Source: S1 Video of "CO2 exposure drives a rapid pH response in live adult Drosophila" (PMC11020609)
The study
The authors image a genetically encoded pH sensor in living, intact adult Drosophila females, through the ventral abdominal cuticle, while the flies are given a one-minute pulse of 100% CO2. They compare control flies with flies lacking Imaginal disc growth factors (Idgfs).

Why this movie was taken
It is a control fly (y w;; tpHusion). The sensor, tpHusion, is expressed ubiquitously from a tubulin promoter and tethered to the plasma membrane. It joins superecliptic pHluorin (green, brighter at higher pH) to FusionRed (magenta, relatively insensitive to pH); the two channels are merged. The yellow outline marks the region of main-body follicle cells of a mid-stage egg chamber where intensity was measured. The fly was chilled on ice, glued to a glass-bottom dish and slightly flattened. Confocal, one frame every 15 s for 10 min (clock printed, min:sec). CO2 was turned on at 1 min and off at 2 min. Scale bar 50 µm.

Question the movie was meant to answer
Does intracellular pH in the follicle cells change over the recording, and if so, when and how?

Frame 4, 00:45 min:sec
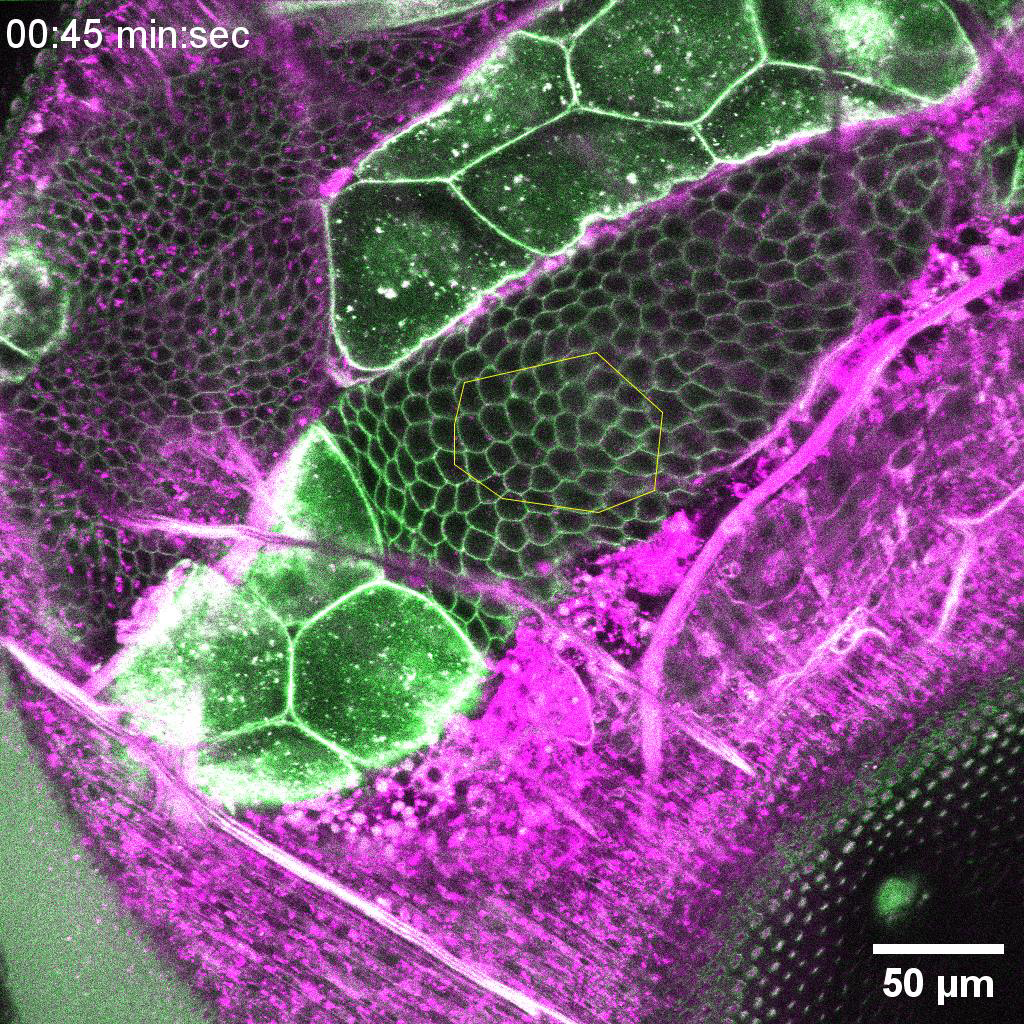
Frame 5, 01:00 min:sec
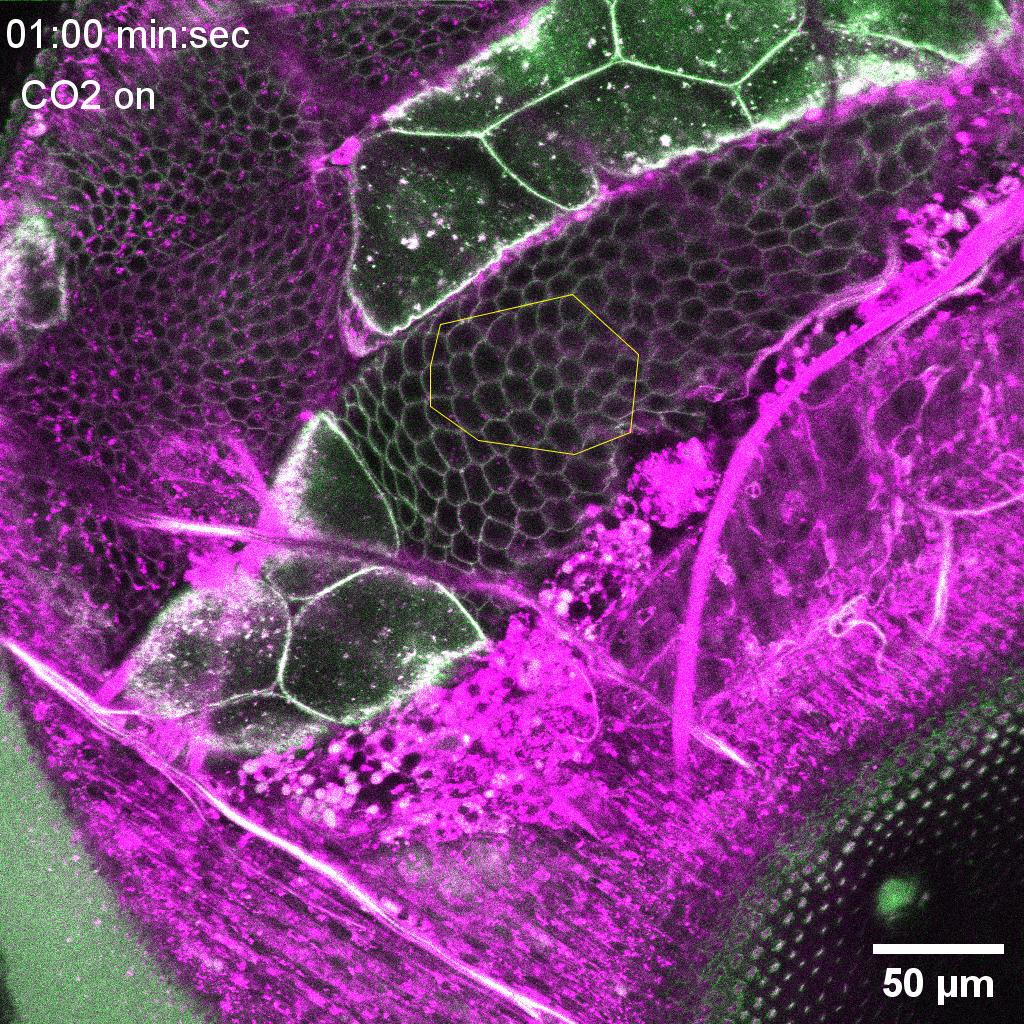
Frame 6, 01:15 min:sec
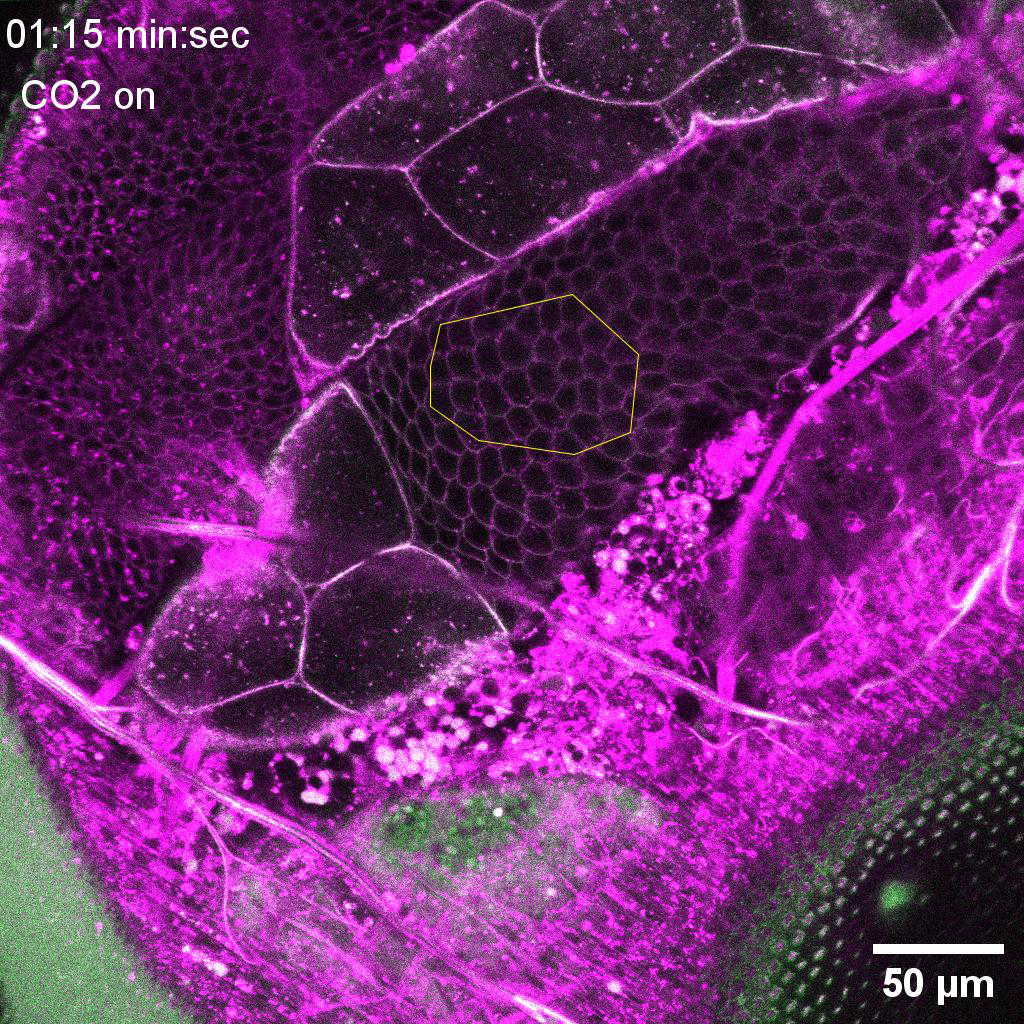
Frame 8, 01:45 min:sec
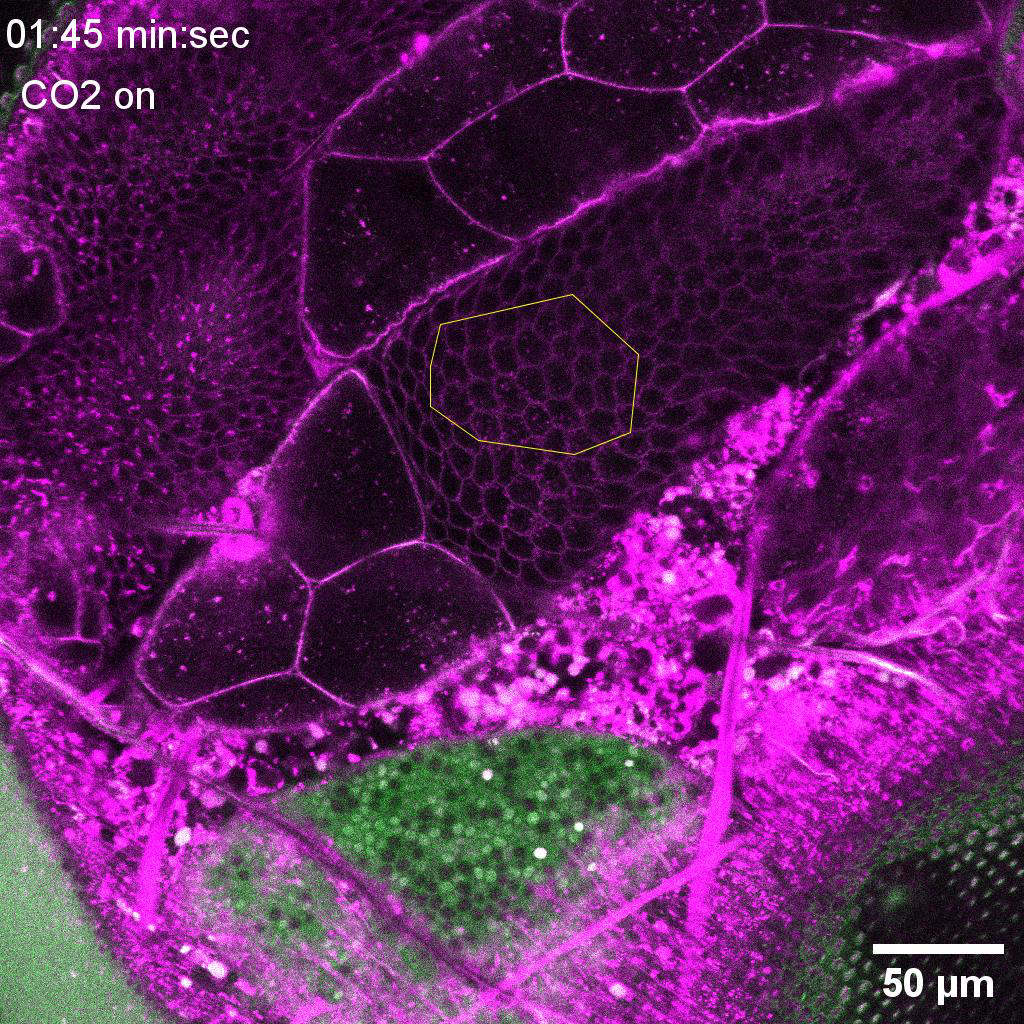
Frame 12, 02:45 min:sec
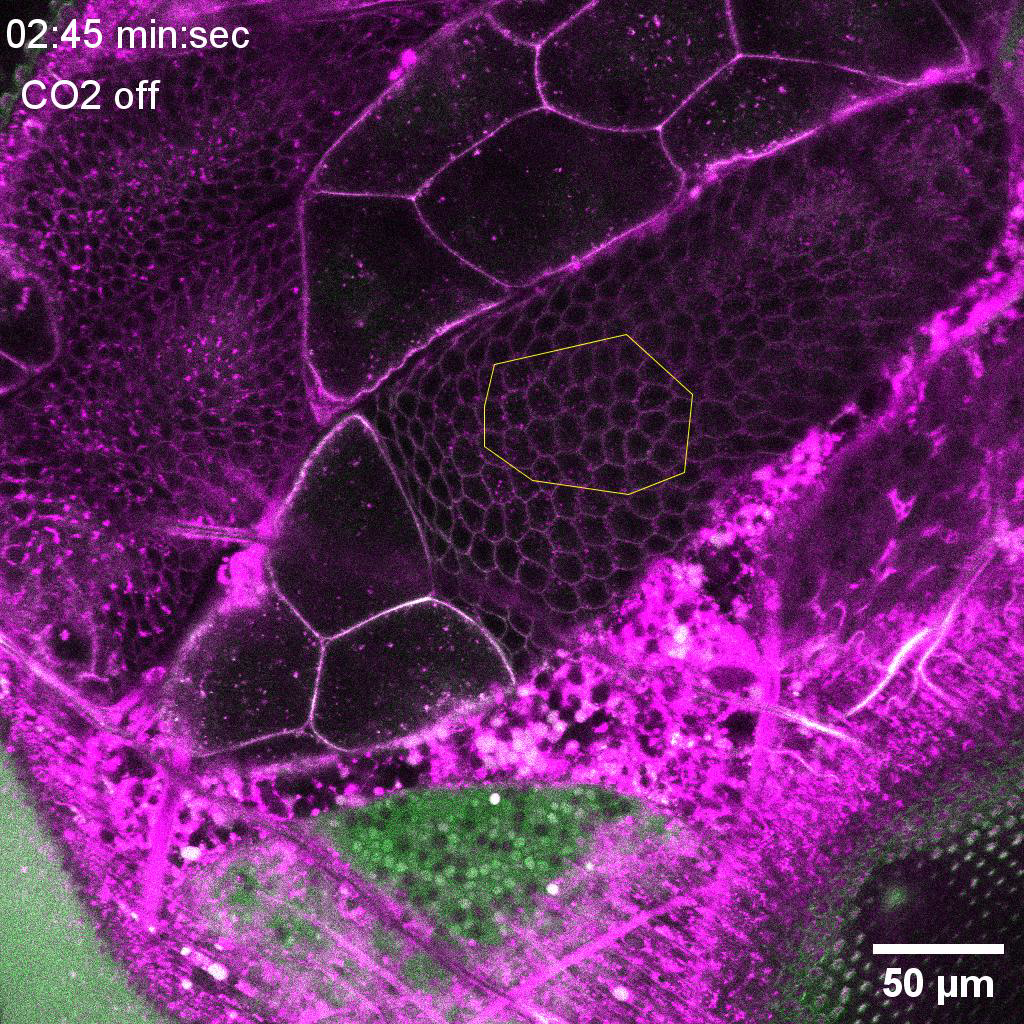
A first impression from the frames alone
Organ movement stops later than pH falls and returns strongly only when pH is mostly restored. At frame 6 follicle pHluorin/FusionRed is already about a third of rest, yet the upper nurse cells still slide about 30 µm and their edge crinkles. Movement then nearly ceases, scallops smooth, and large squeezing with scalloping returns near frame 23, at about 84% of the resting ratio. CO2 is known to immobilize flies. The lag on entry and the long quiet exit suggest that muscle or its nerve input follows a threshold or a slower variable than follicle pH. The smooth quiet shape may also show the ovary without active muscle tone. One fly with irregular resting movement cannot establish this.

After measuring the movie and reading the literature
CO2 briefly stills the fly's ovary
A one-minute pulse of pure CO2 makes the fly's restless abdominal organs go nearly still in most of the movies checked, and movement comes back over the next one to three minutes at a similar clock time but at different acidity readings in different flies, so this looks like ordinary CO2 anaesthesia rather than a special delay or pH threshold.

Two things could not be tested: whether movement outlasts the fall in pH on entry, because frames are 15 seconds apart, and why movement stops, because there was no nitrogen control, graded CO2 or muscle reporter.

What is seen is stilling. Before gas, ovarioles in this restrained fly are squeezed and indented and tissue moves many micrometres between frames. Deformation measured on the pH-insensitive red channel falls from 26 pixels to 4 by frames 7–10, the quietest stretch of S1. Matching improves in those frames, so dimming is not the cause. Decorrelation drops during CO2 in 6 of 6 movies and deformation clearly in 5 of 6. In 4 of 6 no later window is as quiet by decorrelation; S8 and S14 do have such windows.

The claimed entry lag sets movement against the pH of the later frame. That movement accumulated over 15 seconds of falling pH, and frame 5 alone runs from about 0.79 in upper nurse cells to 0.41 in lower ones, consistent with the slow scan noted in the paper's legend. S1, S2 and S14 still move at 6–7, so a short lag is neither shown nor excluded.

On exit the reader is partly right. After a transient shift at frames 10–12, S1 is again as still at 12–14 as under CO2, and S2 and S8 are also still then. This went against my own first reading of a graded return. But strong movement does not wait for 84% of the resting ratio. By frames 14–18 S1 deformation is 10 pixels, at ratio 0.48–0.65, and follicle and lower nurse cells move well before frame 23. The frame 23–24 squeeze is real but belongs to one ovariole. Over the same minute, movement regained 59–83% of its pre-CO2 decorrelation in S1, S2, S3 and S5 while their ratios spanned 0.48–0.97. No shared pH level marks the return in these 4 movies.

The likeliest account is CO2 anaesthesia of visceral and body muscle with uneven waking. Bellymount introduced CO2 to stop midgut peristalsis and body movement, its successor pulses CO2 to image oogenesis, and isolated ovarioles contract irregularly and independently. A slower variable, including gas clearing from the chamber, remains possible. That quiet tissue is relaxed muscle is inference.

The source paper calls the movements an imaging difficulty. Neither figure nor the two supplements plots motion. What remains new is a rough time course beside pH; the core finding is ordinary.

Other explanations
1. Muscle follows a pH threshold or a slower variable than follicle pH, about 12%. For: quiet persists at frames 12-14 in S1, S2 and S8 while the ratio is rising (ratio usable in S1 and S2 only); movement and ratio correlate (Spearman 0.38-0.75 in 4 movies). Against: no common ratio at return, 4 movies; both simply recover with time; gas clearance from the chamber is itself a delay; the ratio is uncalibrated and is not from muscle.

2. Real entry lag, about 5%, not testable. For: upper nurse cells still move 8.7 µm at 6-7, ratio 0.34-0.24; median motion peaks or stays high at 5-7 in S2 and S14 and at 5-6 in S3. Against: displacement integrates 15 s; much of 6-7 in S1 is a common shift of 8.1 px, which could be passive settling.

3. Chance quiet in irregular movement, about 3% for S1; cannot be excluded for S8 and S14. Against: 0 of 26 later windows as quiet by decorrelation in S1, S2, S3, S5.

4. Dimming, focus or stage artefact, low. FusionRed fell only about 20% and matching improved in quiet frames (0.80-0.90); lower-left cuticle moved 0-4 µm. The shift at 10-12 in S1 could still include body movement or settling when gas flow stops; not separated.

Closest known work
Nearest: PMC7004386 (Bellymount, passages opened). Same mount principle; CO2 inhibits midgut peristalsis and body movement, with a movie. Differs: gut, no pH, no time course in the passages read.
PMC11708215 (Bellymount-PT, passages opened): 4 min CO2 pulses as anaesthesia for imaging oogenesis, flies waken between. Differs: no pH or measured motion in the passages read.
PMC1526757 (passages opened): irregular, independent, spontaneous ovariole contractions. Differs: isolated tracts; no CO2 found in passages.
PMC11020609 (source, opened): pH without motion.
Left as new: only a rough time course of ovary movement beside follicle pH, in 4 flies. Anoxia-coma papers were seen as openings only; CO2 action at fly neuromuscular junctions is a recalled lead not found in checks.

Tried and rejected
My first reading, that movement returns in a graded way from 15-45 s after CO2 off, failed on a check: the shift at frames 10-12 (S1, S5 and, in deformation, S3; not S2, S8, S14) is followed by renewed quiet at 12-14 in S1 and S5. I no longer count it as recovery. The smoothed 50% and 80% crossings are contaminated by that transient and by noisy pre-CO2 frames, so frames 14-18 are used instead. Automatic ROI ratios for S8 and S14 were erratic and not used; S2 used a fixed box. Whole-frame pixel differences mix brightness and motion. Scallops were judged by eye. The first block-matching run printed nothing (outputs read). Genotype was not tested (2 null, 4 control).

